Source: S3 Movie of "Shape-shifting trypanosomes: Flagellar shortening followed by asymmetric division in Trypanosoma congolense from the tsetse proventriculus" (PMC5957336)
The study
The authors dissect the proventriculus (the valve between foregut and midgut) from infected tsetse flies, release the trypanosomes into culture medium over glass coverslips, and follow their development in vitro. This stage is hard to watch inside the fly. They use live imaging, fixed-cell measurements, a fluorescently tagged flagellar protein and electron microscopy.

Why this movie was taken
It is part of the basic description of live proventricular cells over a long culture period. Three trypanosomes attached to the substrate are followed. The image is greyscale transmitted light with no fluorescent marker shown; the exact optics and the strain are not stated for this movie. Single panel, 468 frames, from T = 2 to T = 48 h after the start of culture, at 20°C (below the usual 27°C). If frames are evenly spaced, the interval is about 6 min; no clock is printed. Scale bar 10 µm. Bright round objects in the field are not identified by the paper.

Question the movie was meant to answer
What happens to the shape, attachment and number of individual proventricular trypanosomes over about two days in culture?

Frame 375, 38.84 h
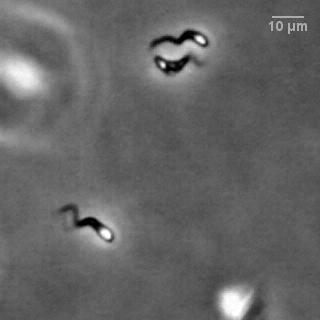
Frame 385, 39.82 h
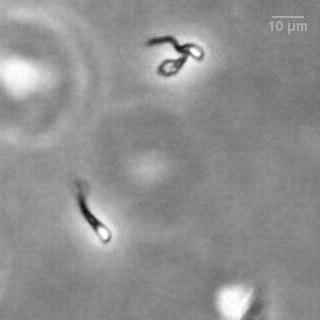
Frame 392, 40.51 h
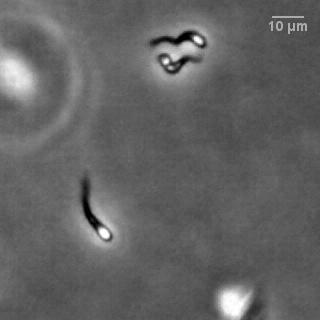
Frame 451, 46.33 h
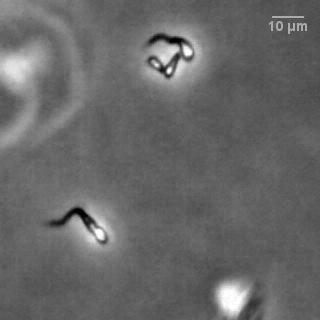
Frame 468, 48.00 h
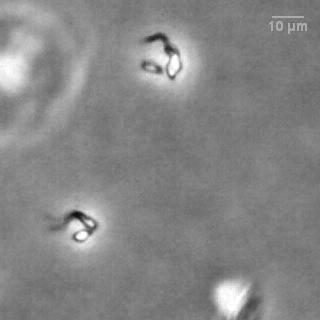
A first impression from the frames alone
A one-compartment rear becomes a hinged, folded-back lobe within about 1.5 h while the longer part keeps the anchor. Seen: one pale compartment at 46.33 h; a pale rear lobe and small pale areas ahead of it at 46.62 h; at 48.00 h a lobe of about 5 µm is folded back beside the longer part, which still has the thin front. Notes report the lobe alone blurring at 47.41-47.90 h. Inference: this fits late unequal division in which the large cell keeps the grip and the short cell is born at the rear without a visible long flagellum. No lengthwise cleft or second flagellum was seen beforehand, so how the furrow ran is unexplained. Complete separation is not shown.

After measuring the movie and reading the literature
Attached trypanosome buds off a small rear daughter
At the end of the movie the rear of one attached parasite pinches into a small body that swings and folds back on a hinge, as an upper neighbour did about seven hours earlier; this is very probably the unequal first division the paper describes.

What is not shown comes first: the lower cell has not separated when the file ends, and nothing here labels DNA or flagella in its lobe.

Two of the three attached cells in this field form a small hinged body at the rear by 48 h. The third, the upper cell with the long front, keeps one rear compartment with no visible waist through frames 358-468. In the lower cell a notch appears at 451-452 (46.3-46.4 h), a waist with two closed outlines at 455 and 458, and a dark septum at 459 and 461. In 462, 466 and 467 only the lobe is blurred, and in 468 it lies folded back on a thin link. The lobe is about 4.5-7 µm long.

The measurements are weaker than the pictures. An automatic compartment count gave 0 of 71 frames before and only 3 of 18 after, because it often lost the lobe. Septum brightness did not separate early from late frames. The hand-measured fold overlaps controls in 456 and 458, and its large value, 102 degrees against 4-9, comes from the last frame alone.

The best control is the second event in the same field. One of the upper pair shows a waist from about 373-378 (38.6-39.1 h), a folded lobe at 392 and 398, and a gap first at 406. The gap returns at 414, 418, 427-428, 433-434, 462 and 468, but the two bodies touch again in between, as at 410, 436 and 449. So the small body stays tethered or close, and the moment of cutting is not established. S4, S5 and S6 show mothers with such daughters already formed; nine sampled frames of S2, before division, do not.

The explanation is late unequal cytokinesis: the remodelled mother keeps her long front and grip while a short daughter is cut off at the rear. The nucleus and flagellum of the daughter are inferred from fixed cells (Figs 4, 5, 7, 8, S3 Fig). Furrow direction is also taken from the paper, which describes it starting at the daughter's front and leaving a wide bridge to the mother's rear; this movie cannot show it. A kinked single cell or an anucleate fragment is unlikely but not excluded by label.

The source paper reports this: the S3 caption says two of the three cells divide to give a small daughter, the count found here. What remains is rough timing from two events, about 1.6 h from waist to strong fold in one and about 3 h from waist to first gap in the other, at 20°C with even spacing assumed. It does not test the authors' sliding-bridge idea. Interest is low.

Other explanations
(a) One undivided cell kinking or swelling: for, the rear looks different with every change of focus, and the fold angle overlaps controls in 456 and 458; against, two closed outlines in 455, 458, 463 and 465, lobe moving alone, thin link in 468, and the second event showing gaps. Probability 0.03.
(b) Rear fragment without a nucleus, or a bleb: for, no DNA label here and the lobe looks rounded in 465; against, it keeps a firm outline, the second event's body keeps its shape and moves to 48 h, and the paper's fixed cells of this shape have two nuclei. Untested in this cell. Probability 0.03.
(c) A swimming cell landing at the rear: against, frames 449-455 show the lobe arise from the existing rear. Probability below 0.01.
(d) Focus artefact alone: against, the outline changes while the longer part stays sharp. Probability below 0.01.

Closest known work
PMC5957336 (source; opened): the same event in the same movie, with DNA, PFR1 and SEM. What is left as new is only rough live timing from 2 events. PMC10656021 (opened, keyword passages): T. cruzi epimastigotes divide unequally, new-flagellum daughter about half the length of the other; other species. PMC5039179 (opened, keyword passages): T. vivax asymmetric division in tsetse mouthparts, a trypo-epi type in fixed cells. PMC11520290 (opened, keyword passages): attached Crithidia divide into rosettes; other organism. PMC10919850 (queried, no matching passage; abstract only): T. congolense attachment regulator.

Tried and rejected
Threshold segmentation captured the phase halo (discarded). Band-pass compartment count was weak: 0 of 71 before, 3 of 18 after. Septum brightness did not separate early from late. My earlier draft said the neighbour divides 8 h earlier and that it separates completely; viewing every frame from 358 to 468 corrects this to about 7-8 h (waist 38.6-39.1 h versus 46.4 h) and to intermittent gaps with repeated contact. One search returned mostly general cytokinesis papers.

